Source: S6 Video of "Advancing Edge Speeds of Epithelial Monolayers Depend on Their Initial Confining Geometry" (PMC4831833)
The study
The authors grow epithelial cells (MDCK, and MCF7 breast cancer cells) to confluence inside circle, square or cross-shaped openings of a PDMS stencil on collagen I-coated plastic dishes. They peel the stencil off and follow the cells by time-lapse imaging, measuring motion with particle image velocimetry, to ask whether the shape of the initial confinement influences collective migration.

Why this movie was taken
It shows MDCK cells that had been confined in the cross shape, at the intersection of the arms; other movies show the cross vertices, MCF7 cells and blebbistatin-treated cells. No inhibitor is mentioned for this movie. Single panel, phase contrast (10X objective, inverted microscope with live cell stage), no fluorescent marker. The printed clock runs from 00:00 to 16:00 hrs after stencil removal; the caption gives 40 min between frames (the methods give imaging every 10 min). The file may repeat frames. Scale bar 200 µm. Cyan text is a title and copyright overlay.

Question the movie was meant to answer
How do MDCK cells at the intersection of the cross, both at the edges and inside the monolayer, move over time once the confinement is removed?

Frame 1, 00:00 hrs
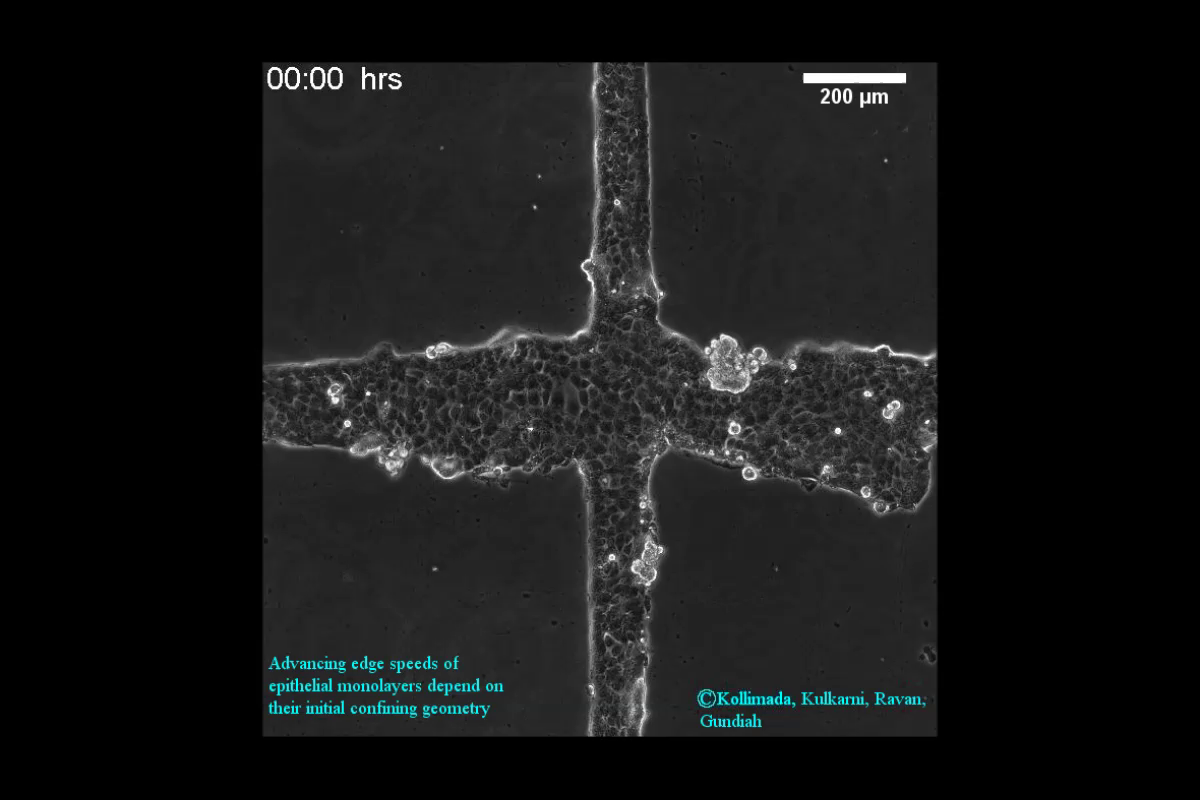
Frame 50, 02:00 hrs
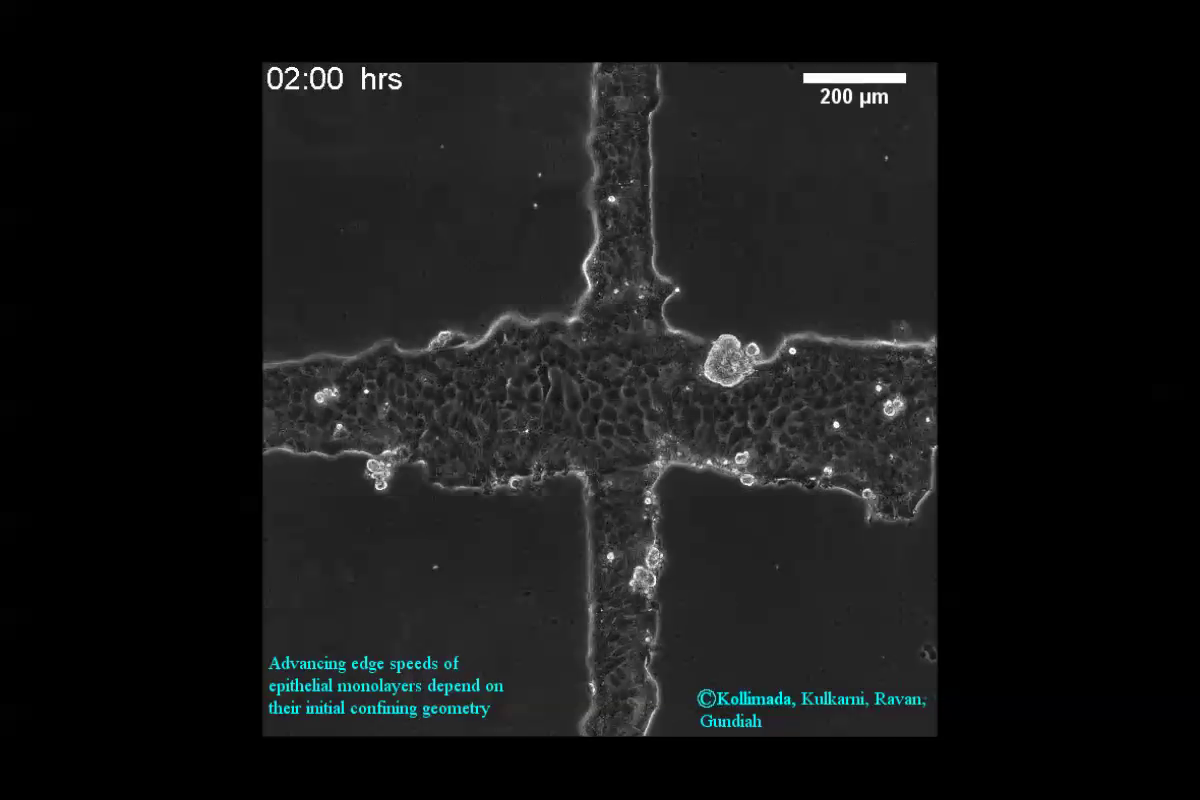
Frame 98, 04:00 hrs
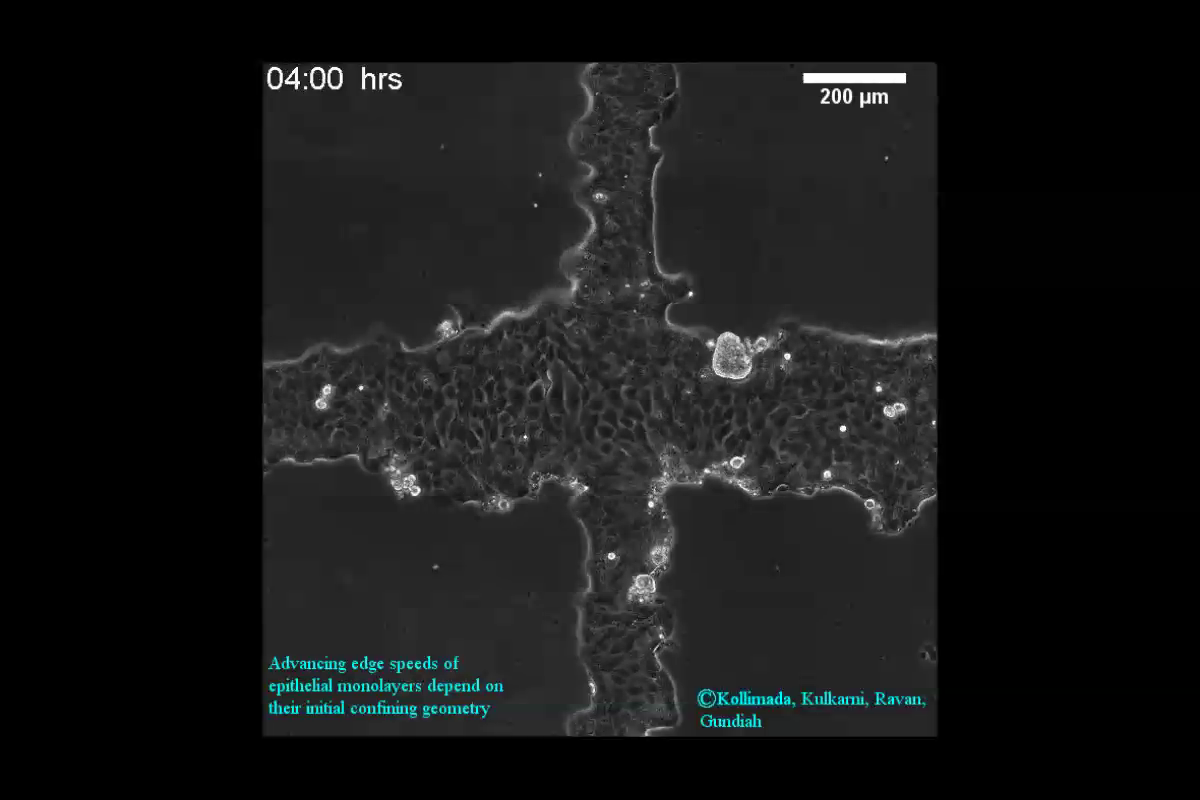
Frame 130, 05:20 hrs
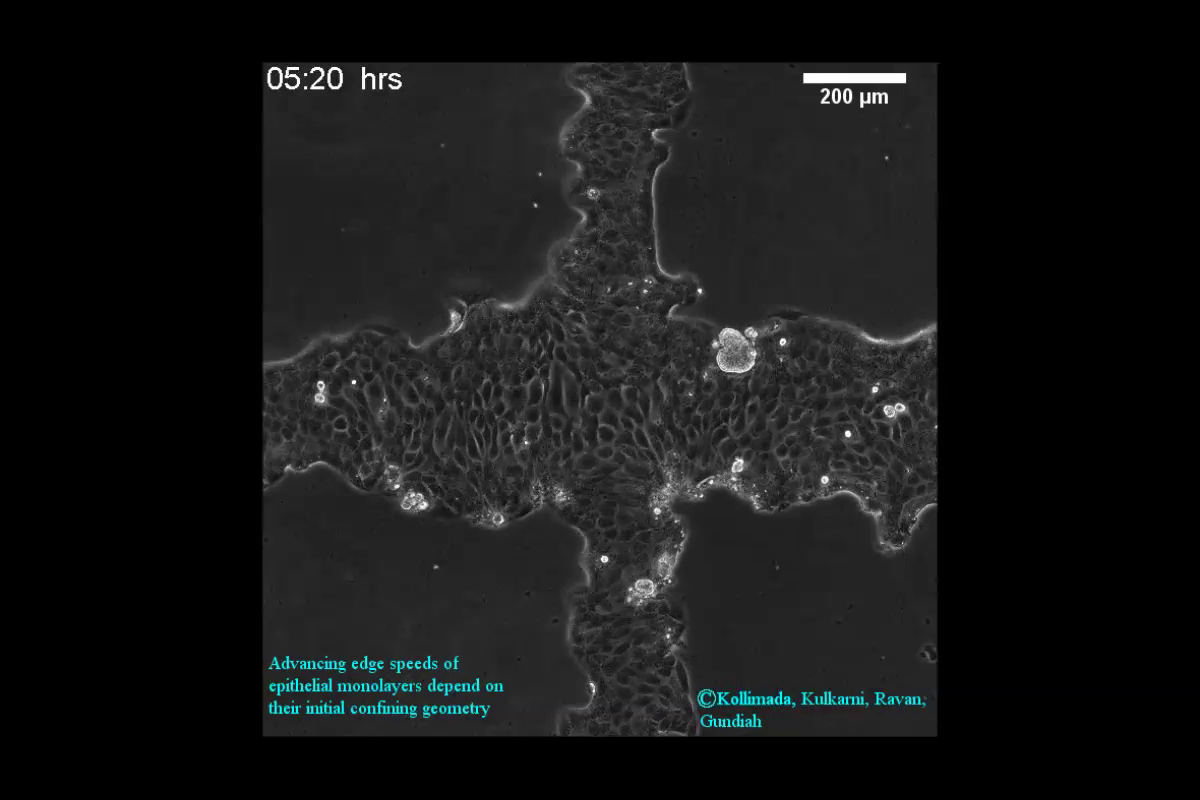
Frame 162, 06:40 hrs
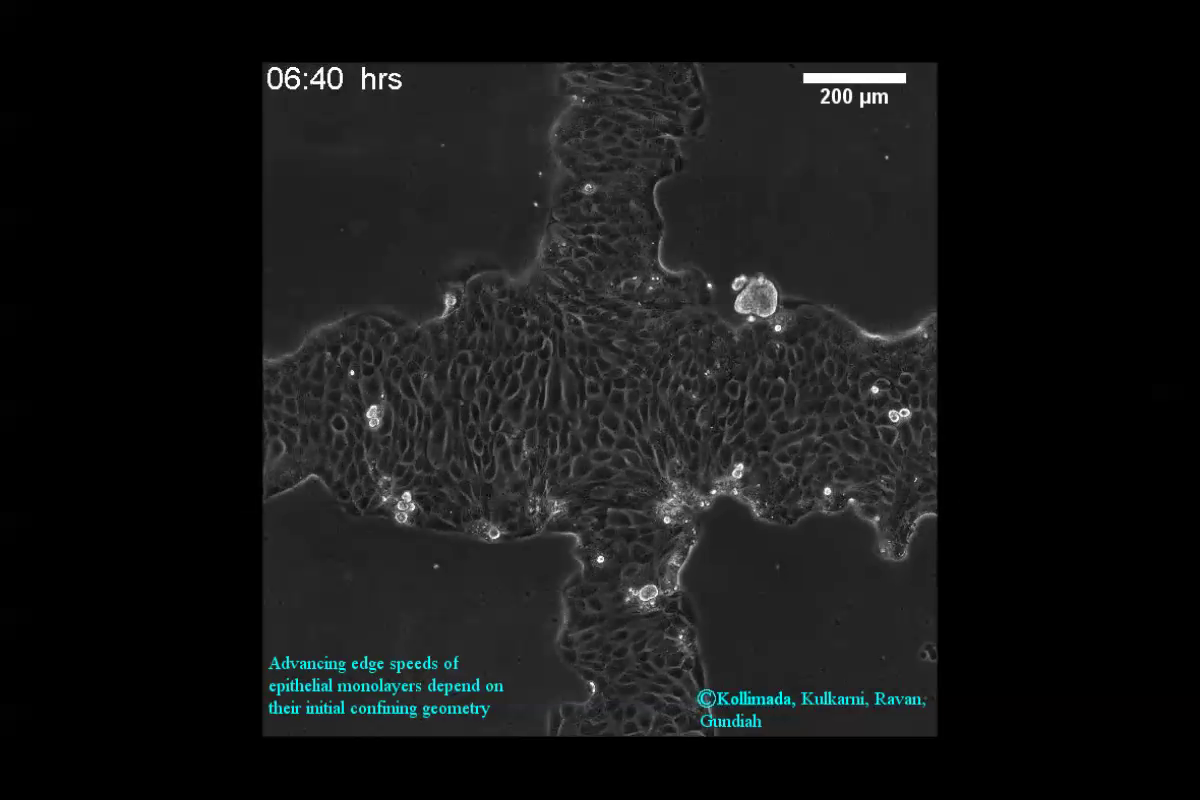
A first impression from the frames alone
The two facing margins of one straight arm behave differently, and the side that held back near the corner ends up ahead. The frames show the left margin scalloping and advancing by 02:00-05:20, while the long smooth right margin beside the corner hardly moves. Later the left margin slows and the right one keeps advancing, so by 16:00 the right has travelled farther by eye. Riding bodies at the arm's base also drift right at 12:40-14:00. Both margins had nearly the same starting geometry, so initial shape alone cannot explain this. The narrow sheet may polarise as one unit in a tug-of-war whose winning side switches, or local collagen or peeling damage may have delayed one side.

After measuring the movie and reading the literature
Late-starting edge of one cell strip overtakes
In one of two cell strips measured, a long edge that held still for several hours later passed the opposite edge and ended about 100 micrometres further out; in the other strip the early edge stayed ahead.

What could not be tested comes first. This is one arm of one cross, with no actin, force or collagen image, and the only other measured arm, in S7, belongs to the same cross and does not repeat the overtaking: 1 of 2 arms.

In the upper arm the effect itself is real. The two long edges start nearly parallel, about 130 µm apart. Away from the corner the left has moved 42 µm and the right 22 at 4 h; they are level by 5.3-6 h; at 16 h the right is ahead, 284 against 175 µm. Sideways drift is about 3 µm. The left sets off first in 10 of 11 sampled rows; at the topmost the right does. Near the corner the left count is inflated by the rising horizontal arm, and with those rows included the final gap is only 244 against 276 µm.

The right edge is a smooth bright line until it lets go. Departure broadly runs from the top (2.2 h) towards the corner (7.8 h at row 142), then turns back to 6.7 h at the lowest rows. A tension cable giving way beside protruding cells would look like this, and the paper stains such cables in other samples, but here it is an inference. Other margins speak against a general rule: the upper left has little order, and part of the lower left, about 0.4 mm from its corner, leaves as late as 7.9 h. Nor does waiting longer make an edge faster: it does in the upper arm (25 against 15 µm/h), while in the lower arm the earlier edge is faster (19.8 against 14.0).

The tug-of-war half of the first reading is weak but not excluded. Until about 9 h the tissue flows outward on both sides, and residual speeds are uncorrelated. Yet facing points are negatively correlated at 8 and 10 h in the upper arm, possibly from contaminated rows, and afterwards the middle, then all thirds, drift right. The other half, a local delay of one side, fits better; whether debris or peeling set it cannot be told.

The paper's Fig 11B already plots unequal opposite edges at 2 h, and local leader release with cable breakage is known (PMC6110746). Figs 10, 13 and 14, with MDCK crosses, and the last quarter of the text were not opened. What remains new is a single measured example of the later edge overtaking: a new case of a known kind, of modest interest.

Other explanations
1. Whole-strip tug-of-war with a switching winner (about 15%). FOR: middle third turns right from about 8.7 h; all thirds go right at 14-15.3 h while the left edge barely advances; facing-point correlation in the upper arm is -0.49 at 8 h and -0.70 at 10 h, outside the shift null. AGAINST: divergence before 9 h, so coherent drift follows the crossover; residual left-right correlation 0.00 and -0.06; facing correlation inside the null in the lower arm at all four times and in the upper arm at 4 and 6 h. Limits: arm-mean speeds correlate positively (0.45, 0.64) but were not detrended, so shared acceleration alone could give this; the -0.70 may come from left rows contaminated by the horizontal arm, which I did not retest. Late coupling is not excluded.
2. Peeling damage, collagen or debris (about 20%; may also be what set the delay in the leading explanation). FOR: a debris clump and spur sit by the right corner from the start; peeling is uncontrolled. AGAINST: the same ground is later crossed at over 20 µm/h. Not imaged, so not excluded.
3. Drift, repeats or compression (under 3%). Drift about 3 µm against a 20-110 µm effect, seen in clean images at 4, 8 and 16 h.
4. Corner geometry alone (under 5%): similar left and right corners, only one margin waited long; but the corners are not identical.

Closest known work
PMC6110746 (Vishwakarma 2018, opened passages) is nearest: MDCK released from PDMS stencils, leaders selected locally by followers pulling, with actin cable breakage downstream. Same: local, stochastic release. Different: two facing margins of a strip are not compared in the passages read.
PMC4831833 (source, opened): same arms; unequal opposite edges at one time in Fig 11B, no time course by side.
PMC4510701 (opened passages): cable and crawling coexist along an MDCK edge and depend on curvature; protruding regions halt until neighbours catch up. Different: closing gaps, where negatively curved edges move faster.
PMC12527913, PMC7235313, PMC5990758: search abstracts only.
Left as new: one measured example of a delayed margin overtaking its partner.

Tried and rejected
First PIV script returned nothing; rewritten with a known shift, recovered exactly. Arm-wide rows 46-150 mix in the horizontal arm, so rows were restricted. Segmentation at 12-14 h discarded. Late S7 right margin partly lost. Left-right anticorrelation: mixed in the upper arm (negative at 8 and 10 h), absent in the lower arm and in residuals. 'Longer wait gives faster edge' rejected by S7. 'Corner-specific delay' weakened by late rows far from the corner. Searches found no direct precedent.

